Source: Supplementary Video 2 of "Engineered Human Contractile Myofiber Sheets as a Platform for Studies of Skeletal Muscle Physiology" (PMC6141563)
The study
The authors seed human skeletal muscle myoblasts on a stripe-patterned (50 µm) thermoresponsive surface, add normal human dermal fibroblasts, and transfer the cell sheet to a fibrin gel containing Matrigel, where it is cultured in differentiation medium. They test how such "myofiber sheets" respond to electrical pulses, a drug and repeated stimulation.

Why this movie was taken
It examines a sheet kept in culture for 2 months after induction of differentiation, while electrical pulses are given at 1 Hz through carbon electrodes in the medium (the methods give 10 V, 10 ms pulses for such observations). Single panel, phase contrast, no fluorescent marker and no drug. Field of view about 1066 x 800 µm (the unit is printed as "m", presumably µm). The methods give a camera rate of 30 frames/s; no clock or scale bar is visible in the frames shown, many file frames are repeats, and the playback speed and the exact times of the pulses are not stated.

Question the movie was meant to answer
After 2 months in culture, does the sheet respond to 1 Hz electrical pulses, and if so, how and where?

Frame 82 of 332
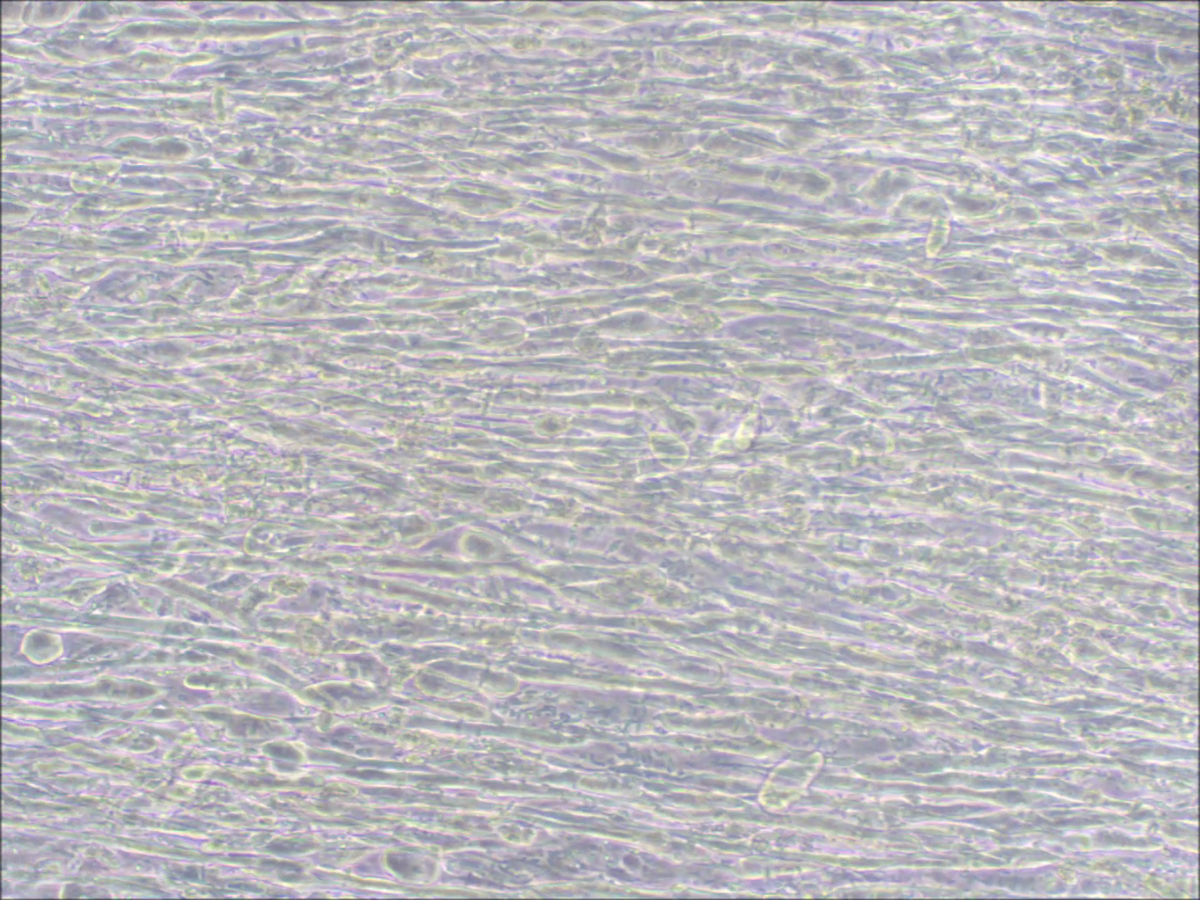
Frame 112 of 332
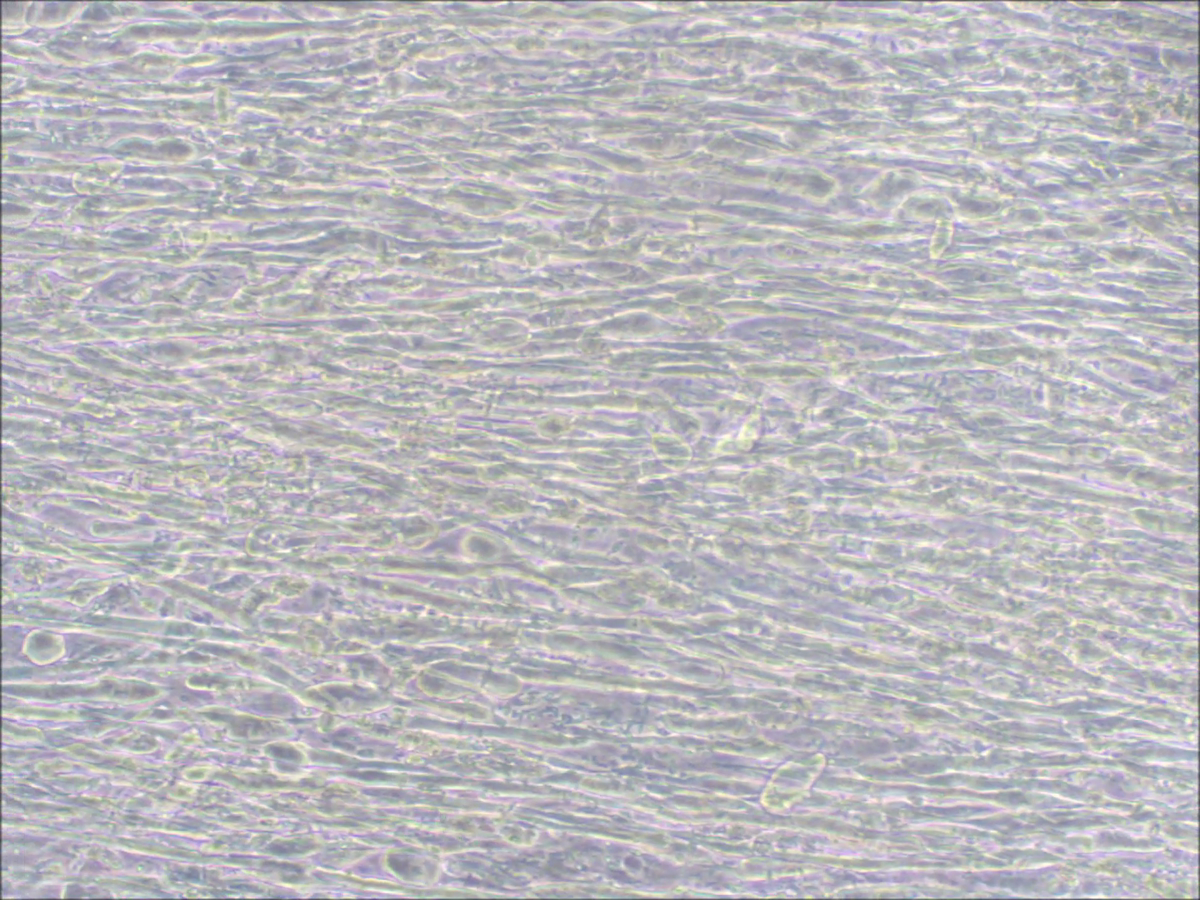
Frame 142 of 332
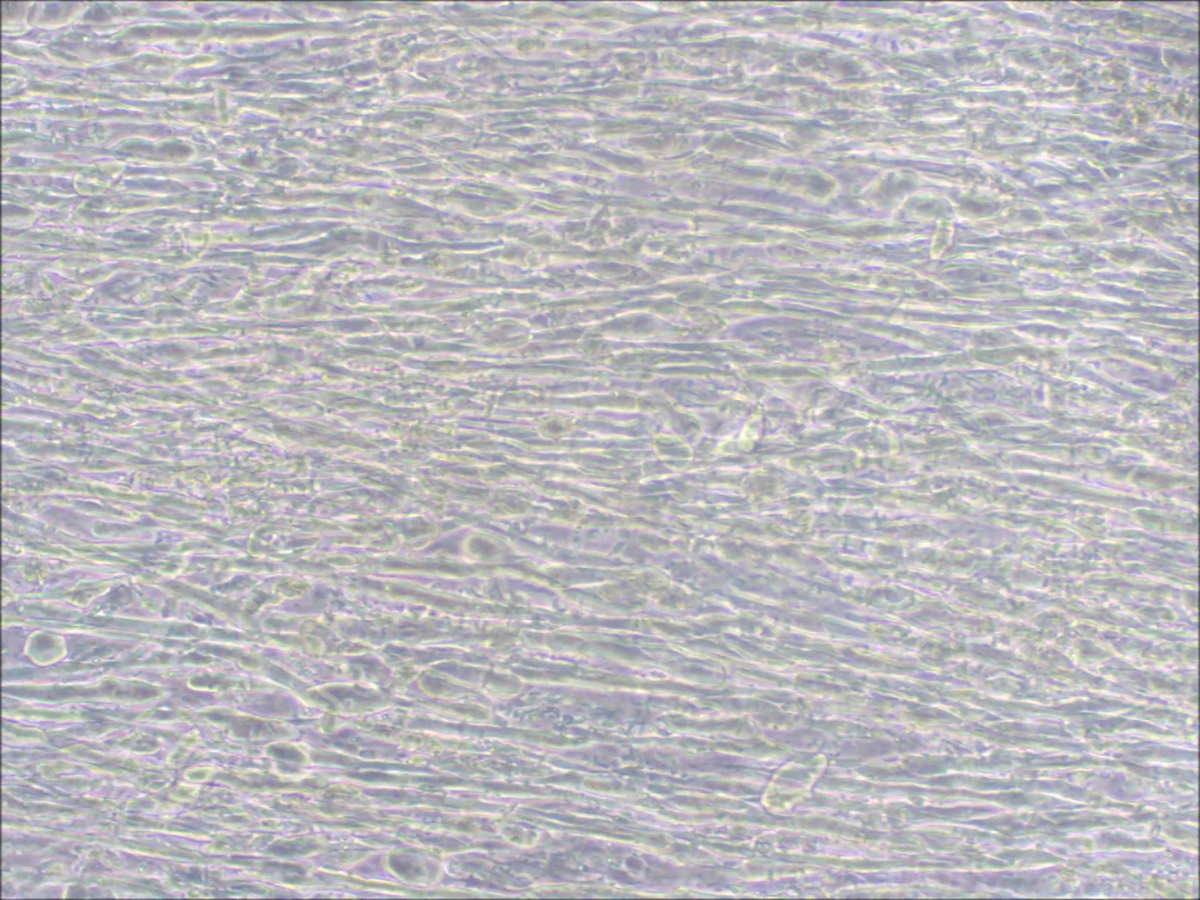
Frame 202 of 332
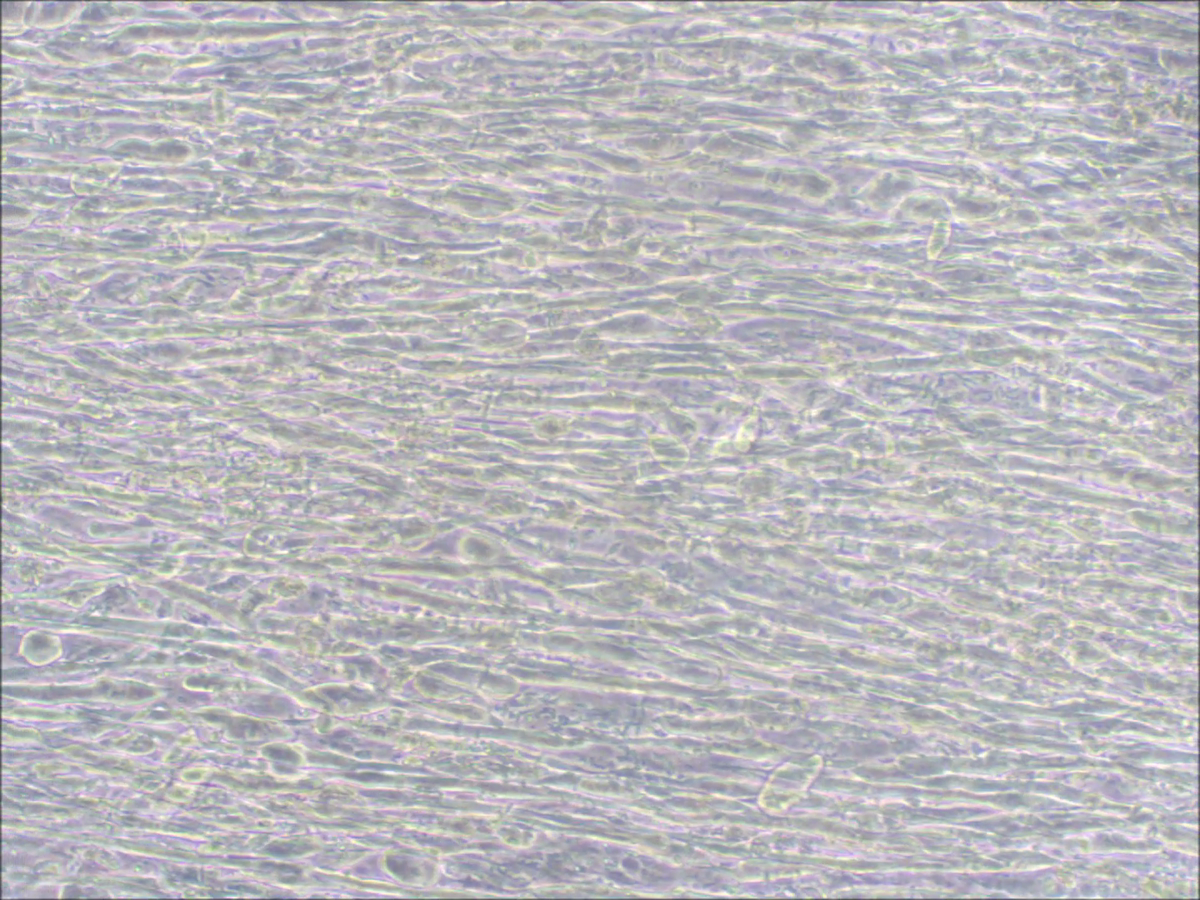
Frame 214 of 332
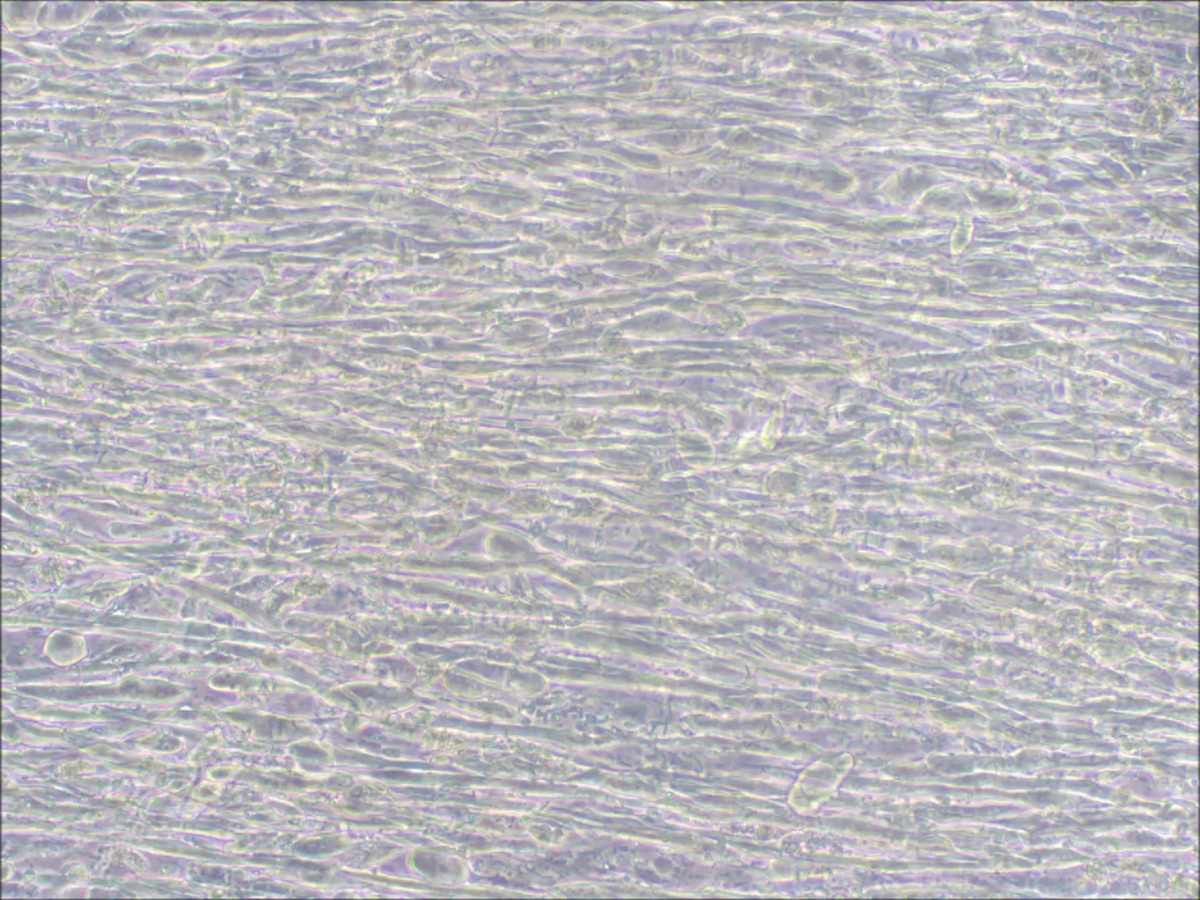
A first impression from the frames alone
The tissue moves about 100 µm while shortening only about 2% within the field, so much of the pull must come from outside it. Seen: all landmarks travel the same way along the fibers, and those farther from the leading side travel slightly more. Internal shortening gives only about 20 µm across a field of about 1.07 mm. Inference: most of this motion is transport, supplied by a longer or stronger contracting stretch beyond the leading side, with the other side yielding. Displacement in one microscope field is therefore a poor measure of local contractility, and a field near a mechanical balance point could look weak in an equally healthy sheet.

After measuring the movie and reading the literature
Lab-grown muscle: movement is not local shortening
In sheets of lab-grown human muscle, the distance tissue moves in one microscope view can differ greatly from how much it shortens there: one view moved about 90 µm while barely shortening, another moved only 16 µm while shortening about 2%.

The deciding test, a strain map of a whole sheet, cannot be run: every movie shows only part of one. Where the pull comes from is therefore inferred. What can be tested is whether motion in a field matches the shortening inside it.

In the 2-month sheet it does not. In 10 of 10 twitches the field moves about 108 µm but shortens 2.0% on the image axis, or 2.4% along the fibres, which is 21-26 µm across the view. The first reader's numbers hold, but not the one-axis picture: motion changes three times more steeply across the fibres than along them, landmarks move 88-146 µm, and the left third shortens about 5% in 6 of 6 beats tested.

Supplementary Video 1 is the strongest case. In 8 of 8 twitches the field moves 82-93 µm and shortens only 0.17-0.32%; tetanus doubles the motion while strain stays near zero. Adding 2% squeeze to a real frame was detected, so the small value is not blindness of the method. Supplementary Video 3 is the reverse: 16 µm of motion with 1.8% shortening, because a nearly still corner lies in view. It is one field, but it is what the first reader predicted near a balance line.

Three results limit the claim. Motion exceeds the field's own shortening in 4 of 7 fields, not all. Across the seven, displacement and strain rank together weakly (0.46), and strongly (0.83) without Video 1. Within one field they fall nearly together, both in relaxation and in ryanodine. So displacement is a fair measure in a fixed field and a confounded one between fields or sheets.

In ryanodine both vanish although the pulses continue, which argues against the electrodes moving the gel, though in another sheet. For the main movie, uniform shortening over about 5.2 mm, within the 7.5 mm half-width, would supply the motion; a stronger region is possible but not needed. Some tilt cannot be excluded, because the image also shrinks across the fibres.

All six figures and the supplement were opened. The paper reports displacement, sometimes worded as shortening, and never strain or field position; it does say force was not measured. In Supplementary Video 4 training raises displacement 3.9- and 4.5-fold but strain 1.8- and 2.9-fold, in two pairs only: a lead, with the paper's direction unchanged.

The principle is known. The nearest paper opened maps strain in cardiac microbundles for this reason. New here is the measured mismatch in human skeletal sheets, useful as a caution about measurement.

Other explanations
- Electrodes or field force move the gel: 0.04. For: large common shift. Against: under continued 1 Hz pulses in ryanodine motion falls 16, 7, 2, 1, 0 µm, with strain. Different sheet, so untested in the main movie.
- Stage movement or editing: about 0.01. Against: 10 of 10 beats, smooth relaxation, still rest periods.
- Tilt, focus or magnification change as sole cause of strain in the main movie: 0.1. For: about 2% shrinkage in both directions, non-affine residuals. Against: shear dominates; Video 3 shrinks 1.8% along, 0.4% across; 3 of 3 Video 4 panels refitted shorten along and widen across. A tilt contribution would lower true local shortening.
- Field passively dragged with right side anchored: 0.1 for the main movie. Against: all three thirds shorten. For Video 1 it remains open, since net strain is near zero.
- Uniform contraction toward a fixed midline, no stronger region: 0.5. For: constant ratio and 5.2 mm within the half-width. Against: uneven thirds and strong shear.
- Sheets simply differ in true contractility: cannot explain 91 µm with 0.2% strain in Video 1, but may explain much of the ranking among the other six fields.
- Bulk motion is not purely along fibres: Video 4 panels move 29 and 66 µm across them. This goes against a one-axis account and is unexplained.

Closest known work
Nearest opened: PMC10965069, MicroBundleCompute (passages). Maps displacement and subdomain strain in engineered cardiac microbundles, argues that one averaged value hides heterogeneity, and warns that opposed deformations can average to zero. Same idea and method class; cardiac and pillar-anchored. Left as new here: the measured mismatch in human skeletal myofiber sheets, in a paper that uses displacement as its readout.
Also opened: PMC12941586 (passages), displacement and strain as distinct quantities in the heart, with geometry and tethering; PMC6141563 (source), displacement only.
Not opened, abstracts only: PMC13492994 (cardiac microbundle metrics), PMC7351515 (non-uniform strain along muscle fibres, model), PMC5805275 and PMC10964252 (video contraction tools).
Seven searches found no paper showing this mismatch in skeletal muscle sheets; titles and abstracts only.

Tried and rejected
- Earlier wording 'displacement nearly unrelated to shortening' withdrawn: ranks agree without Video 1, and 3 of 7 fields show less motion than shortening.
- Earlier 'repeats in 3 of 3 movies' withdrawn: see counts.
- Checks gave no output (inferred timeouts); rerun as 18 and 37.
- A check fits for Video 4 untrained A (25 blocks) and trained B (failed) discarded; the untrained A sign reversed on refit (227 blocks). Untrained B comes from a check only (383 of 400 blocks), at low panel resolution.
- Movie 1 tetanus clipped at -180 px; refit gives -199 to -211 px.
- Two-dimensional extrapolation to a still point dropped: the across-fibre gradient varies 0.015-0.07 between bands.
- Thirds in Video 1 (-0.8, 0, +0.4%) are weak: middle and right intervals include zero, so no stretched zone is claimed.
- Video 1 at the printed scale (about 91 and 184 µm) does not match Fig 2A (about 35 and 100 µm); same sheet, landmark or scale unknown.

